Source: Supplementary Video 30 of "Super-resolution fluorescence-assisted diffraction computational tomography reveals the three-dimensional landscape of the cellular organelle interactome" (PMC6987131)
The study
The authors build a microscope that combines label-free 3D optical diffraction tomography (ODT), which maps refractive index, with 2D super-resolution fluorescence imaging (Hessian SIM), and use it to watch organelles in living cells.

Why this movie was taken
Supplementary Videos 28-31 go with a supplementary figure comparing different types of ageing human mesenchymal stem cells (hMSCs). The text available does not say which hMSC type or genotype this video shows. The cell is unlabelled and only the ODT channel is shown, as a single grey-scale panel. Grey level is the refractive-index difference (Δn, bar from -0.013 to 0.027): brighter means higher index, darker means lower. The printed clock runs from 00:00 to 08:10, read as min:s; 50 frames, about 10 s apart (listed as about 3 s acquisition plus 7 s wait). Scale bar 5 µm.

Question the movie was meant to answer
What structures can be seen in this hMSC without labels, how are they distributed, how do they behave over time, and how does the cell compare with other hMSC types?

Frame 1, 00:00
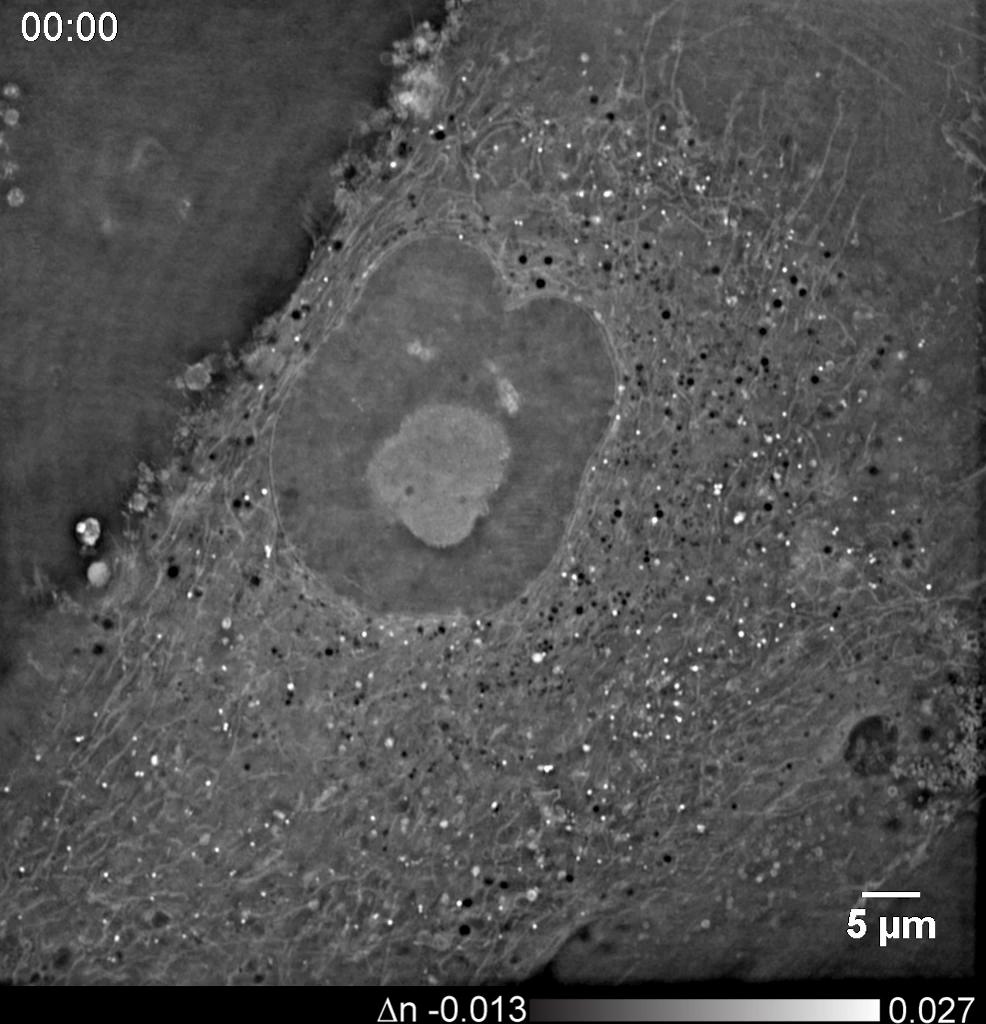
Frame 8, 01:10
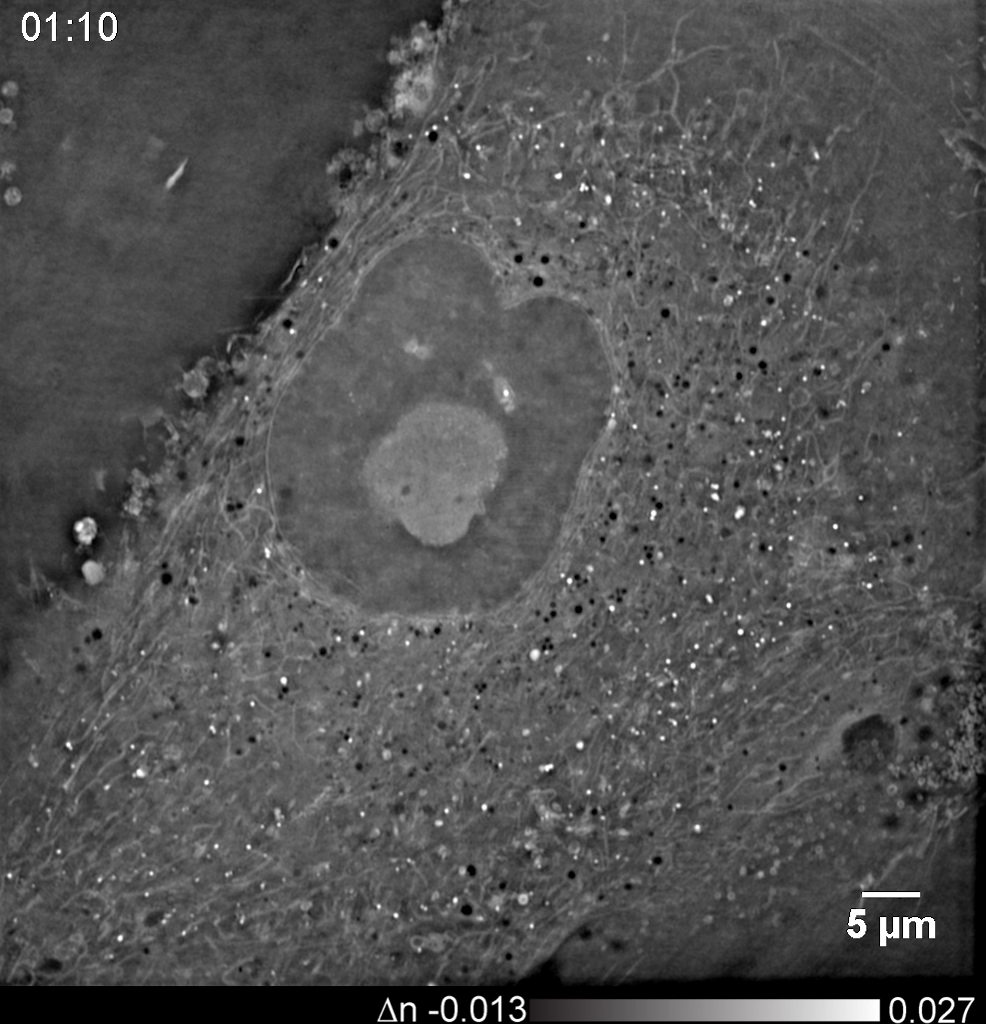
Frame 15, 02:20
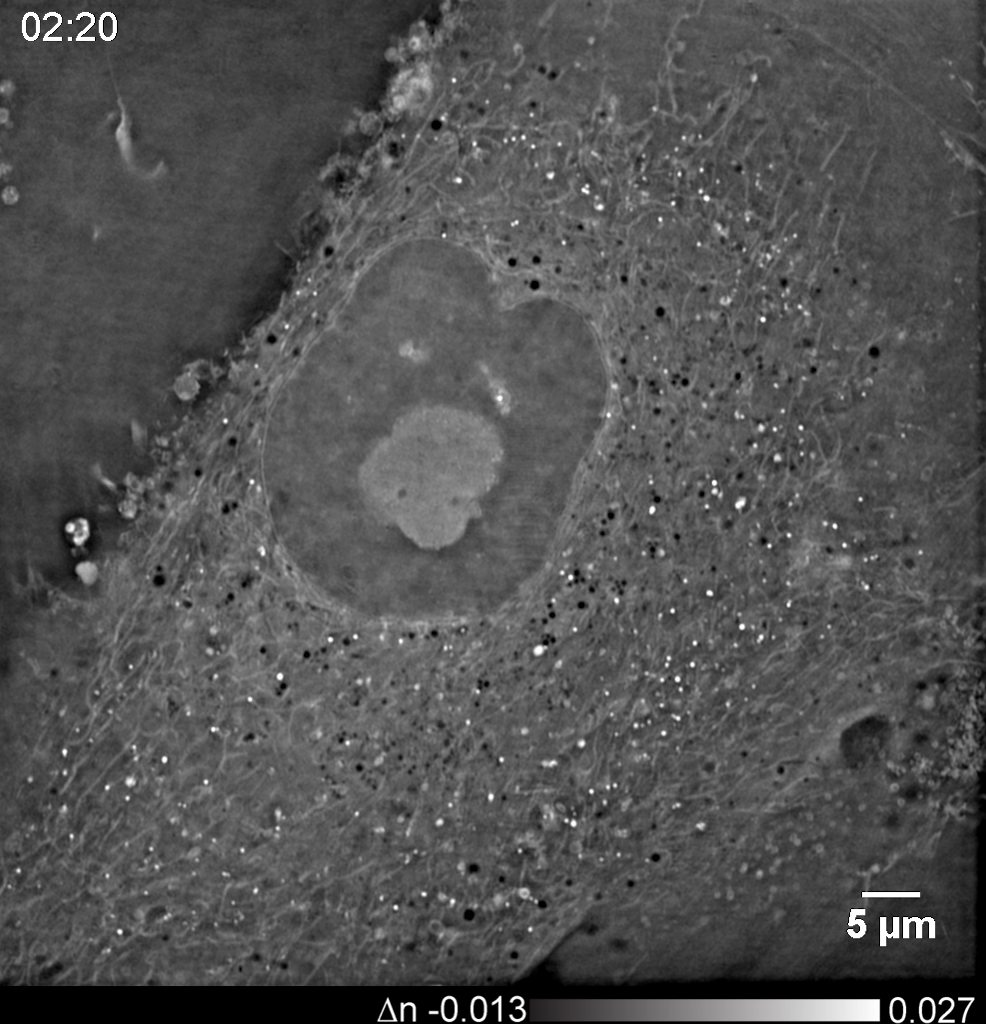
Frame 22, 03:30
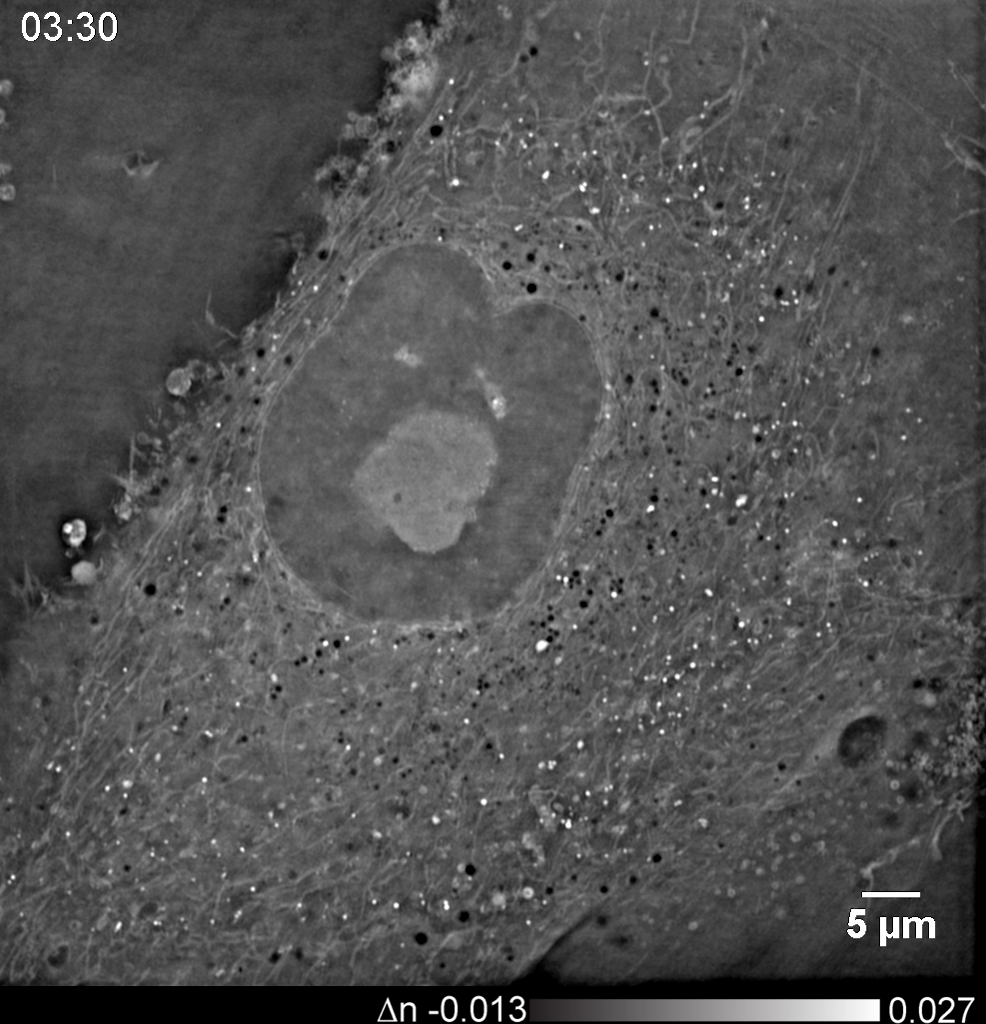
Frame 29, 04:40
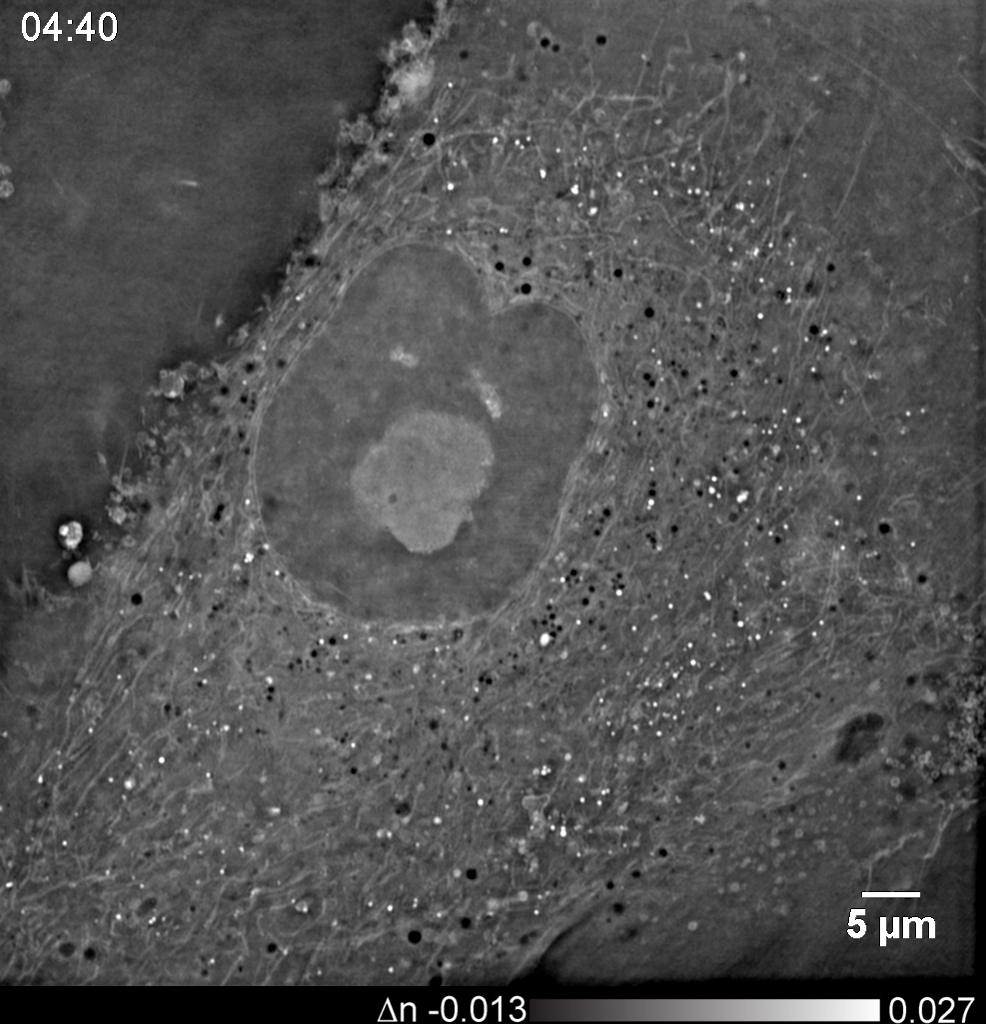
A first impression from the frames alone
The nucleus slides through the cytoplasm, and vacuoles in one flank run ahead of it in the same direction. Seen in frames: the nucleus, nucleolus and two dense nuclear bodies shift together by about 3 µm toward the free edge and along it, without visible rotation, since the dense bodies and nucleolus keep the same relative geometry. Granules and vacuoles just below the nucleus do not follow, while those in the free-edge strip go the same way and partly faster. The free edge moves out by a similar distance although no lamellipodium is seen. Inference: this is a gradient of movement across the cell, fastest along the free-edge bundle and near zero below the nucleus, rather than whole-cell translocation. The nucleus may be dragged by the same moving cytoskeletal layer that carries the vacuoles, and the flank may bulge outward because the nucleus is arriving. In other migrating cells, actin flow coupled through LINC complexes moves nuclei.

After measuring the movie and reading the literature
Nucleus moves with a shearing swirl of cytoplasm
In one unlabelled progeria-model stem cell the nucleus shifts about 2.5-3 micrometres toward the free edge in eight minutes, roughly as far as the average of the cytoplasm around it, which shears in a slow swirl that runs fastest just inside the free edge.

The cell is the homozygous LMNA G608G stem cell of Fig. S15c, matched by eye. Two limits come first. The cause is untested: there is no actin label, no perturbation and only one plane. And close agreement between nucleus and surrounding cytoplasm is clear in only one of three measured cells.

The motion itself is real. Nuclear landmarks move 2.6-3.3 µm toward and along the free edge; the estimate depends on method, 2.5 µm by grid and 3.1 µm by registration. Rotation is 1-2.5 degrees. The flank runs ahead: organelles within 15 µm of the edge travel about 3.4-4.1 µm along it, falling near zero at 30-40 µm and reversing slightly beyond. Linked dark vacuoles and bright granules show a similar gradient. The outward component varies much less, so the gradient is mainly shear parallel to the edge.

The claim that cytoplasm below stays behind is only partly right. Organelles directly below follow the nucleus; the chosen cluster and dense granule lie below and to the right, moving about 2 µm the other way. Averaged around the nucleus, the cytoplasm moved (-2.54,+0.61) µm and the nucleus (-2.39,+0.76) µm by grid. A linear flow turning 3.8 degrees explains 81% of the ring, in the same sense in every third of the movie.

Several measurements go against exact carriage. The linear fit at the nuclear centre, (-2.75,+0.88), excludes the grid value, and registration gives (-2.93,+1.12), so slip of 0.2-0.5 µm is possible. Inner-ring windows overlap the nucleus, two sectors hold two points each, and steps of nucleus and strip do not correlate. Drift may supply up to 1 µm of leftward motion, though it cannot create opposite motion in neighbouring regions.

Of three measured cells, two swirl, with opposite hands: this one and the WRN-/- cell, whose nucleus turned 5 degrees against 3.8 for its ring. The heterozygous LMNA cell does not swirl, R2 0.15, and its nucleus slips. Wild type was not measurable with confidence. No genotype or chirality claim follows.

The best reading is approximate carriage of the nucleus in a shearing cytoplasm. Active LINC pulling is not needed, and progerin is reported to block actin-dependent movement, but it is not excluded. The source paper reports only vacuole density for these cells. The nearest opened work is viscous coupling of the nucleus to moving boundaries. What remains new is a displacement map of one cell: a new case of a known kind.

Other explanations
1) Drift or whole-field translation: contributor up to about 1 µm (0.6); sole cause 0.03, because neighbouring regions move oppositely.
2) Rigid rotation of sample or cell: for, the ring fit is mostly rotational. Against, the nucleus turned 1-2.5 deg versus 3.8 for the ring, and there is a shear term of 0.10. 0.07.
3) Nucleus actively pulled by LINC/TAN lines or a dorsal layer (first reader): dorsal layer not imaged. Against, no large slip and progerin is reported to block actin-dependent nuclear movement. For, slip of 0.2-0.5 µm is not excluded and the heterozygous nucleus slips. 0.2.
4) Whole-cell shift toward the edge: explains the outward part (1.1-2.2 µm everywhere; less after drift) but not the along-edge gradient. Contributor 0.5.
5) Arriving nucleus pushes the flank out: similar outward motion of strip and nucleus, order cannot be told. 0.1.
6) Chiral swirl of fixed hand: the WRN cell has the opposite hand (-3.82 deg). Only two swirling cells, so weakly tested. 0.05.
7) Out-of-plane tilt of the nucleus: for, the distance between its two bodies fell 5%. May contribute to landmark differences. 0.2 as a contributor.

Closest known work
Nearest opened: PMC8730821 (passages), moving cell boundaries transmit viscous stress through the intervening network to the nucleus. Same: nucleus follows the network around it. Differs: about nuclear shape, no shear swirl map.
PMC13282567 (passages): states that progerin blocks actin-dependent nuclear movement (citing Chang 2019) and enhances microtubule coupling. Differs: LPA-stimulated fibroblasts, rearward motion.
PMC8043254 (passages): actin retrograde flow and TAN lines move nuclei away from the leading edge. Differs: direction, labelled actin.
Not opened, abstract openings only: PMC12387757 chiral nuclear rotation in epithelial cells; PMC6432717 chiral actin swirling in confined fibroblasts. PMC3900993, recalled as work on actomyosin rotating nuclei, was unavailable, so prior reports of such swirls are not excluded.
Left as new: a label-free organelle displacement map in one homozygous LMNA G608G hMSC, with the nucleus near the ring mean.

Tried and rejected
Threshold edge detection failed on debris; kymographs read by eye instead. First forward-backward run gave no output; repeated on a coarser grid. Similarity fit over nuclear points had a 10.6 px residual from bad tracks, replaced by registration. Static references in blank medium were uninformative or fixed pattern. Fixed chirality not supported: WRN has the opposite hand. 'Nucleus always turns less than its ring' rejected: in WRN it turned 5.0 deg CW against 3.8 for the ring. Exact carriage ('no net slip') withdrawn: the linear-fit CI excludes the grid value. Step correlation gave no sign of nucleus-strip coupling. A ring test clear of the nucleus was not run because the call budget was nearly used.

